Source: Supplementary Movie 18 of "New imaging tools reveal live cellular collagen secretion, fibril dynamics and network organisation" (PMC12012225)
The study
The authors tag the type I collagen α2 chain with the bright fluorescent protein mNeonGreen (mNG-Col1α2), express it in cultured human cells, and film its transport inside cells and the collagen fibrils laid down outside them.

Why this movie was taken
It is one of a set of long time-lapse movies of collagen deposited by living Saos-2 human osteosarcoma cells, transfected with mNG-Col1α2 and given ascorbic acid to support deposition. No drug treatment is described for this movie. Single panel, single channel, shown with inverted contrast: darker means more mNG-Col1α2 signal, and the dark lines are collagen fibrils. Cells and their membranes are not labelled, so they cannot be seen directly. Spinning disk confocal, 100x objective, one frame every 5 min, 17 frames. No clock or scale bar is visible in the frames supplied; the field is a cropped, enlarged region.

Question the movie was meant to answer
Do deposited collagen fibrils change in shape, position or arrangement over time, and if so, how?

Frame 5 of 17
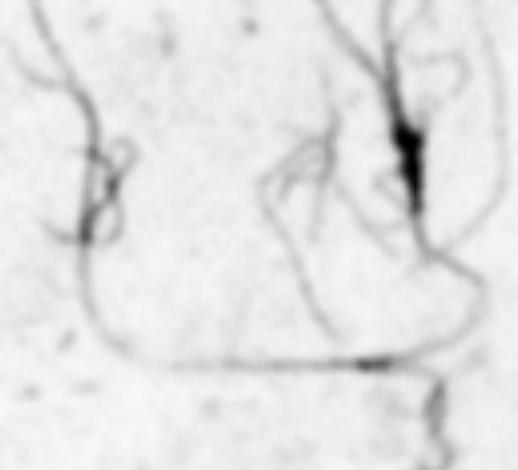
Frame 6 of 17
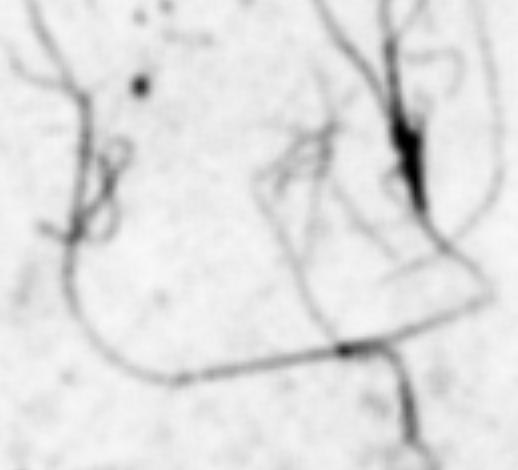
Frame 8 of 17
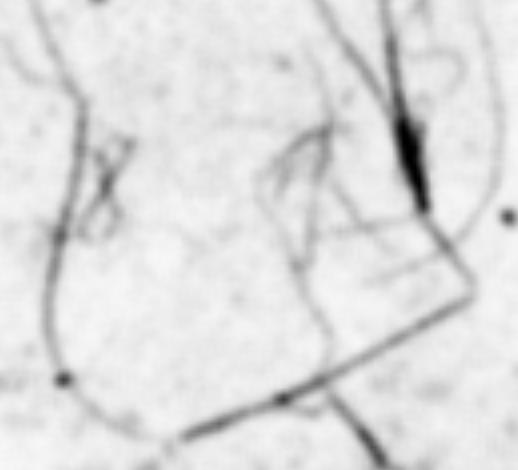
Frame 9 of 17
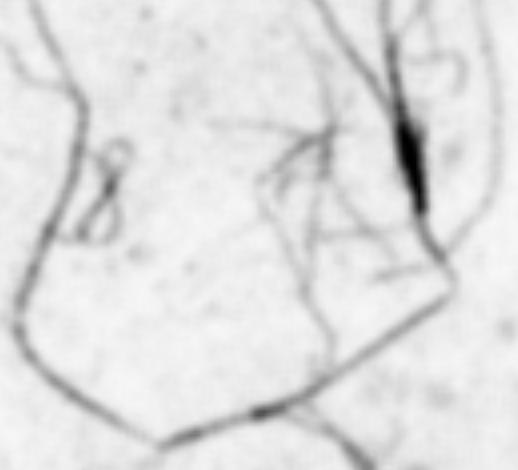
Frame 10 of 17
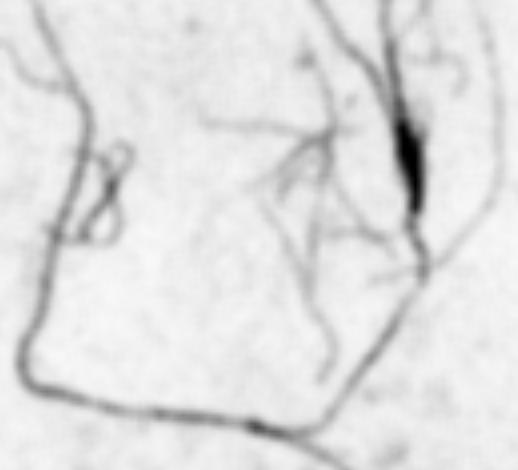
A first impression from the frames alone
A strand keeps a hook after the moving chain that probably bent it has left. Seen: the strand's lower part is fairly straight in frame 5, meets or overlaps the chain in frames 6-9 while the chain's dense spot moves toward the long fibril, and is bent by frames 8-9. From frame 10 the chain has moved away, yet the end remains hooked in that same direction, nearly unchanged to frame 17. Inference: a free elastic fibril should recoil, so this looks like a lasting imprint of contact, from plastic kinking, sticking to the substrate, or being held by a cell. It contrasts with the side strand, which crumples and re-straightens within about 5 min.

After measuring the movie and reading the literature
The collagen hook mostly grew; not bent
In the one event available, a thin collagen strand ends in a lasting hook, but most of that hook is new length added at the strand's tip around the time it touched a moving collagen chain, rather than a straight strand bent by contact and frozen in shape.

This rests on one strand and one contact. Three tests could not be run: depth (no z-stacks), the cell's edge (no label), and the forming of the hook's last 20 px, hidden behind the chain in frames 6-9.

The first reader saw a thin collagen strand meet a moving collagen chain and keep a hook afterwards, and suggested a lasting bend. The hook is real: it persists in 8 of 8 frames after the chain leaves, with a turn of about 45-60 degrees and at most a slight early relaxation.

Bending as the main cause is not supported. The strand is a growing fibril: its tip advances from arc 74 to about 173 px in frames 1-5 and stands at about 214 px in frame 10. The lower hook has no signal above its null paths in frame 5, and the upper hook none in frame 4, although the same test sees the strand above. The older part keeps its path within 3-4 px, about one camera pixel by my scale estimate. So most of the hook, about 2 um, is new length; a fibril laid down curved has no straight state to spring back to.

Some results go the other way. In frame 5 up to about 15 px of faint tip may already be there, and it later lies 5-6 px (0.3 um) further left, so a small deflection of the tip is possible. Sliding by a few px is not excluded.

Two of five other movies show that a curved end needs no sweeping chain. In Movie 13 a tip crosses a nearly stationary fibril, then curls; Movie 19 shows a loop made by growth. None of the five showed a hook after contact. The paper reports curved paths, pauses and looping during growth. Fig. 9B shows this movie, but only the long fibril is discussed.

One weak possibility remains. In frames 7-9 the chain turns about a nearly fixed zone next to the later hook tip, and after it leaves the tip stalls while another fibril front advances 60 px. But the zone is broad, the chain shows no kink there, and the paper's own growth curve has a plateau of about 25 min. Joining or steering is therefore untested inference from one event, at about 15%.

Verdict: a persistent hook is confirmed, its origin as a contact imprint is not; growth along a curved path is the ordinary explanation, at about 75%. Faster imaging in z with a membrane marker, over several contacts, would settle it.

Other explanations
1) Plastic bending of existing strand (about 8%): only the faint terminal ~15 px could have been bent, by 5-6 px; the rest did not exist in focus.
2) Hook present but out of focus before frame 6 (about 5%): not testable without z-stacks; against it, the tip advances progressively in frames 1-5.
3) Hook end is a piece left or peeled from the chain (about 10%): a dark spot sits at the junction in frames 8-9 and the hook tip lies on the chain's path in frames 7-9; but the upper hook is visible off the chain from frame 7 and is continuous with the strand.
4) Adhesion to substrate or cell holding an elastic bend: compatible with the stillness, not needed for a bend that was grown in; untested.
5) Drift or display artefact: rejected as the cause; two separate registrations agree within about 2 px and the hook persists in 8 of 8 frames.

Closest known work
Nearest: PMC12012225 (source, opened): curved growth, pauses, looping during growth, existing fibrils kinked by cell or flow. Left as new: only this one tip's coincidence with a moving fibril, which the paper shows but does not describe.
PMC12595305 (opened, passages): Dendra2-Col1a2 fibrils lengthen on the cell's underside and looped fibrils are pulled by migrating cells; no tip hook at a moving fibril in the passages read.
PMC6759523 (opened, passages): GFP-collagen moved by cell forces in bone cultures; network scale, no single tip.
PMC2887488 (opened, passages): cell-free fibril tips lengthen by accretion at about 0.5 um/h; no cells, no steering by another fibril.
PMC6080847 (not opened, search only): live collagen-GFP in zebrafish skin.

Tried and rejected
Half-intensity tip finding in frames 6-9 runs onto the chain, not used. A first tip detector in a check gave broken values in frames 5 and 10-17 and was replaced. A kink of the chain at the strand: none; departures from a straight line are 5 px or less with no peak there. Following the hook into Movie 16: its tip lies outside that crop. A sliding test with the upper-strand patch was inconclusive at 5-7 px. In a check the parallel null paths on the chain side are contaminated by chain signal in frames 3-5. Searches for permanent kinks in single fibrils or deflected fibril tips found no matching case, in open papers only. The side strand that the first reader contrasted was not measured.

